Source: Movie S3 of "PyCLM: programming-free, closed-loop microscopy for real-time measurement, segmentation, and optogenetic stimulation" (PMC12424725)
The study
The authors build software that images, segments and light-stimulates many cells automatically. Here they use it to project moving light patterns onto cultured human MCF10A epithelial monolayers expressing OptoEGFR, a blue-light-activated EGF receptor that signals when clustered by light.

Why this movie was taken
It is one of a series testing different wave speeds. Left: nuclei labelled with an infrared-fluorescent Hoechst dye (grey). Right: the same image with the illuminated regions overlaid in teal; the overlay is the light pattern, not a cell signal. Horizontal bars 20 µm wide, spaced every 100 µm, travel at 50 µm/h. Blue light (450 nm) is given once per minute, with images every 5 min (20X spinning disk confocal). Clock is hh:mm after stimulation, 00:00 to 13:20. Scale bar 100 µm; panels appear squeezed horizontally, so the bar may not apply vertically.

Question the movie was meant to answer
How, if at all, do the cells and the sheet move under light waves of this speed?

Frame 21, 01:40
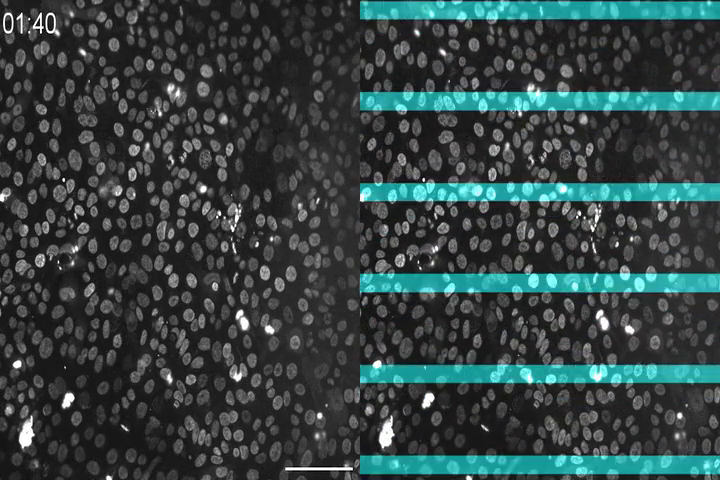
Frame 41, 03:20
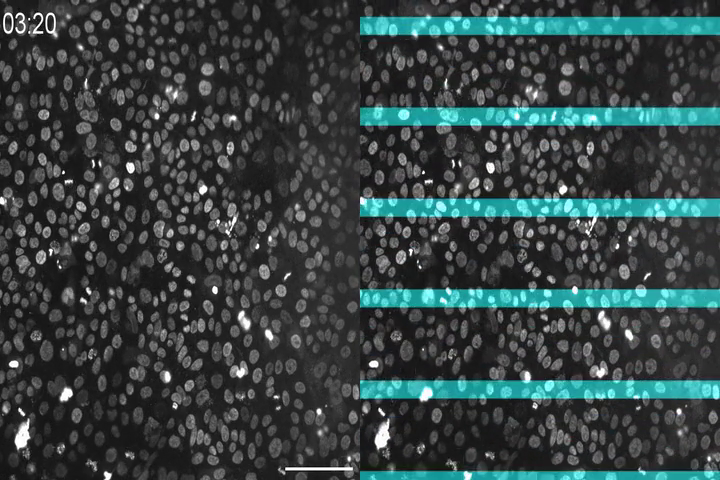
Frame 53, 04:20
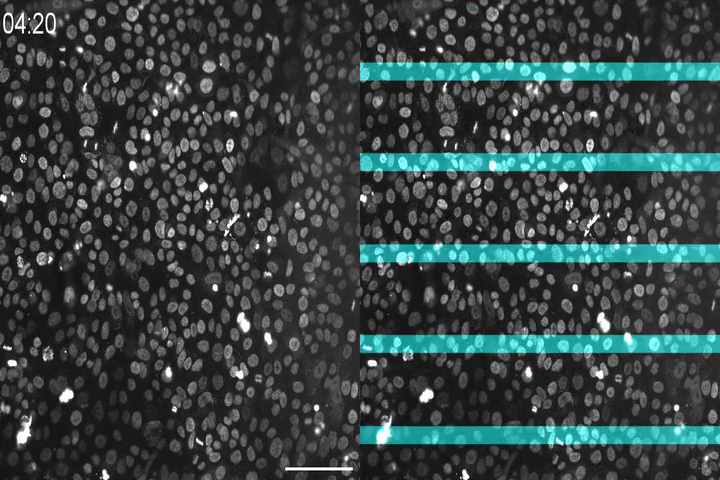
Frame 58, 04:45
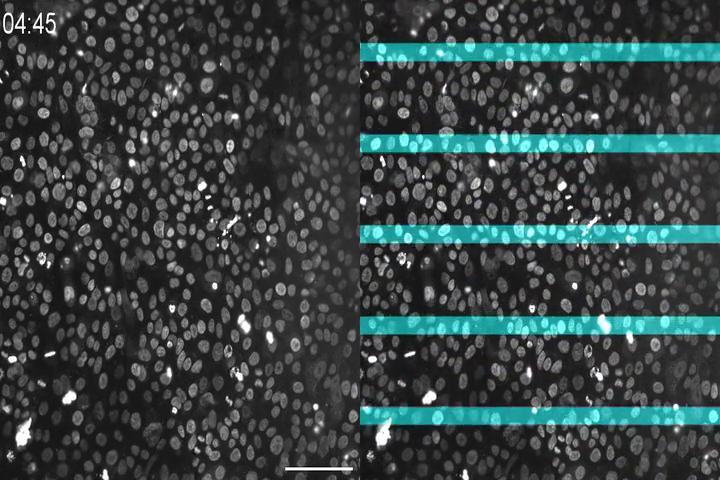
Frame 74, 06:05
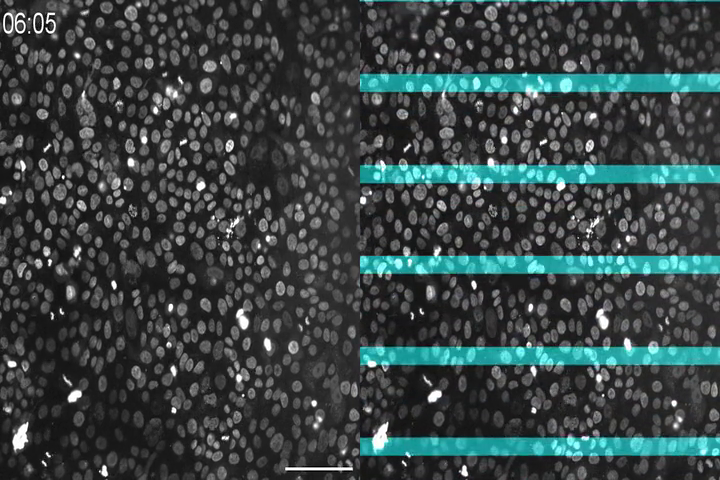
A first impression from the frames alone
Cells move toward a bar before its light reaches them. Averaged nuclei ahead of a bar creep back toward it while unlit. The motion recurs at the wave's spacing and period, and motion across the wave shows no such pattern. Inference: a mechanical pull through junctions, a relayed signal such as ligand shedding and ERK spread, or scattered light could carry the effect one to three cells beyond the bar. Alternatively, this may be late elastic recoil from the previous bar, which passed over an hour earlier. The recoil explanation needs no forward-reaching signal and has not been excluded.

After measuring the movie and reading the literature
Unlit cells creep back toward an approaching light bar
Cells just ahead of a moving light bar creep at about 1.5 µm/h toward it before it reaches them, as the source paper already states and plots; the cause is untested.

The observation is real and already published. In Movie S3, once early field drift has faded, the zone 15-45 µm ahead of the bar moved toward it in 35 of 35 bar passes and 1132 of 1417 tracks, without any drift correction. Speed is about 1.5 µm/h at 25-35 µm ahead. The pattern vanishes for false wave speeds, directions and spacings, is absent across the wave, and survives a method that detects no nuclei. Sway is about a micrometre per two-hour cycle. The paper says cells move toward an incoming 50 µm/h wave, and Fig. 2D shows about -1.6 µm/h a quarter period ahead; Fig. S1B-C gives all speeds and the cross-wave control.

The cause is untested. The decisive experiments, an isolated bar, a contact or ROCK block, an ERK reporter, an ADAM17 block and receptor-free cells, cannot be run on these files.

One partial test can. In the first hour some tissue has not been swept by any displayed bar. In camera coordinates it does not approach the bar: 198 of 430 cells, mean near zero, while the field drifts upward at about 2.4 µm/h. Relative to the field mean 291 of 430 cells do, but only 4 of 5 bars. With a smooth field trend removed it is 275 of 430 cells and 5 of 5 bars, four beyond two standard errors; comparing near and far unlit cells in the same gap, with no subtraction, gives the same sign in 5 of 5, three beyond two standard errors. So recoil from an earlier bar is probably not required, but this is relative motion in one tissue, and light before clock 0 is not excluded.

The slow-wave movie limits generality: in absolute terms only 2 of 32 later passes show approach, because the sheet flows with the wave; relative to the sheet, 22 of 32.

In the static circle, inward motion begins near the lit edge (34 of 43 cells in ten minutes) and reaches 195-260 µm from centre at 1-1.5 h (176 of 240 cells). Against simple contraction, the circle's centre moved outward at first.

I favour a pull through the sheet, helped near the edge by partial lighting of cells. Ligand and ERK relay, known in MCF10A (PMC7498266), and contraction stretching the next layer, reported for MDCK (PMC9573968), are both ordinary. What remains new is the first-pass relative motion and the timing of the spread, each from one tissue.

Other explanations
(1) Elastic recoil from the previous bar as main cause: about 12%. Against: detrended first-pass approach in 275 of 430 cells, 5 of 5 bars, and wave-locked amplitude no smaller in the first hour (1.3 in the first 10 min, then 1.9-2.6) than later (1.55-1.94). For: first-pass motion is only relative, and light before clock 0 is not excluded. A share in later cycles is not excluded. (2) ADAM17/EGFR ligand and ERK relay: about 17%. For: known in MCF10A; S1 outward spread over 1-1.5 h is compatible. Against: edge motion already present in the first 10-15 min. No reporter. (3) Scattered or blurred 450 nm light: about 10%; the teal is drawn, so unmeasurable; does not readily give the late S1 spread. (4) Partial illumination of cells whose nuclei lie outside the bar, polarizing toward it (the authors' general account): probably contributes within one cell of the edge (median nearest-nucleus distance 12-13 µm); not enough for 25-35 µm from the edge without long protrusions. (5) Drift, tracking or overlay artefact: under 3% for later cycles; the early field drift is real and limits the first-pass claim.

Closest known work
Nearest: PMC12424725 (source, opened): same result, stated and plotted. PMC7498266 (opened passages): MCF10A neighbours migrate toward cells with sustained ERK, dependent on ADAM17 and EGFR; oncogene-driven, not moving light. PMC9573968 (review, opened passages): reports Hino 2020, photoactivated ERK causes ROCK activation, contraction and stretch of the next layer, and Aoki 2017, scanned light drives migration toward the stimulus, in MDCK; originals not opened. PMC7935486 (opened passages): ERK-triggered contraction pulls neighbours in cochlea. PMC13507329: search listing only. Source reference 18 (earlier OptoEGFR migration) was not found, so it may hold the S1 time course. Left as new: only the first-pass relative motion and the S1 spread timing.

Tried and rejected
Wrong-speed, reversed and wrong-spacing waves: near null in S3; in S2 less clean (spacing control up to 0.42 against 1.38). Absolute first-pass motion: looked for, not found (198 of 430). Uniform first-pass response across bars: not found before detrending (bar 5 +0.22 in S3; bars 4 and 5 positive in S2). Recoil that grows with cycle number: not seen. Convergence point 4-10 µm ahead of bar centre: present from the first frames, so not clearly recoil; projector or overlay offset not excluded. S2 same-gap contrast: negative for 5 of 5 bars but beyond 2 SE for only 1. S1 inner zone: outward at first, unexplained. Movies S4-S7 not opened; different stimuli.

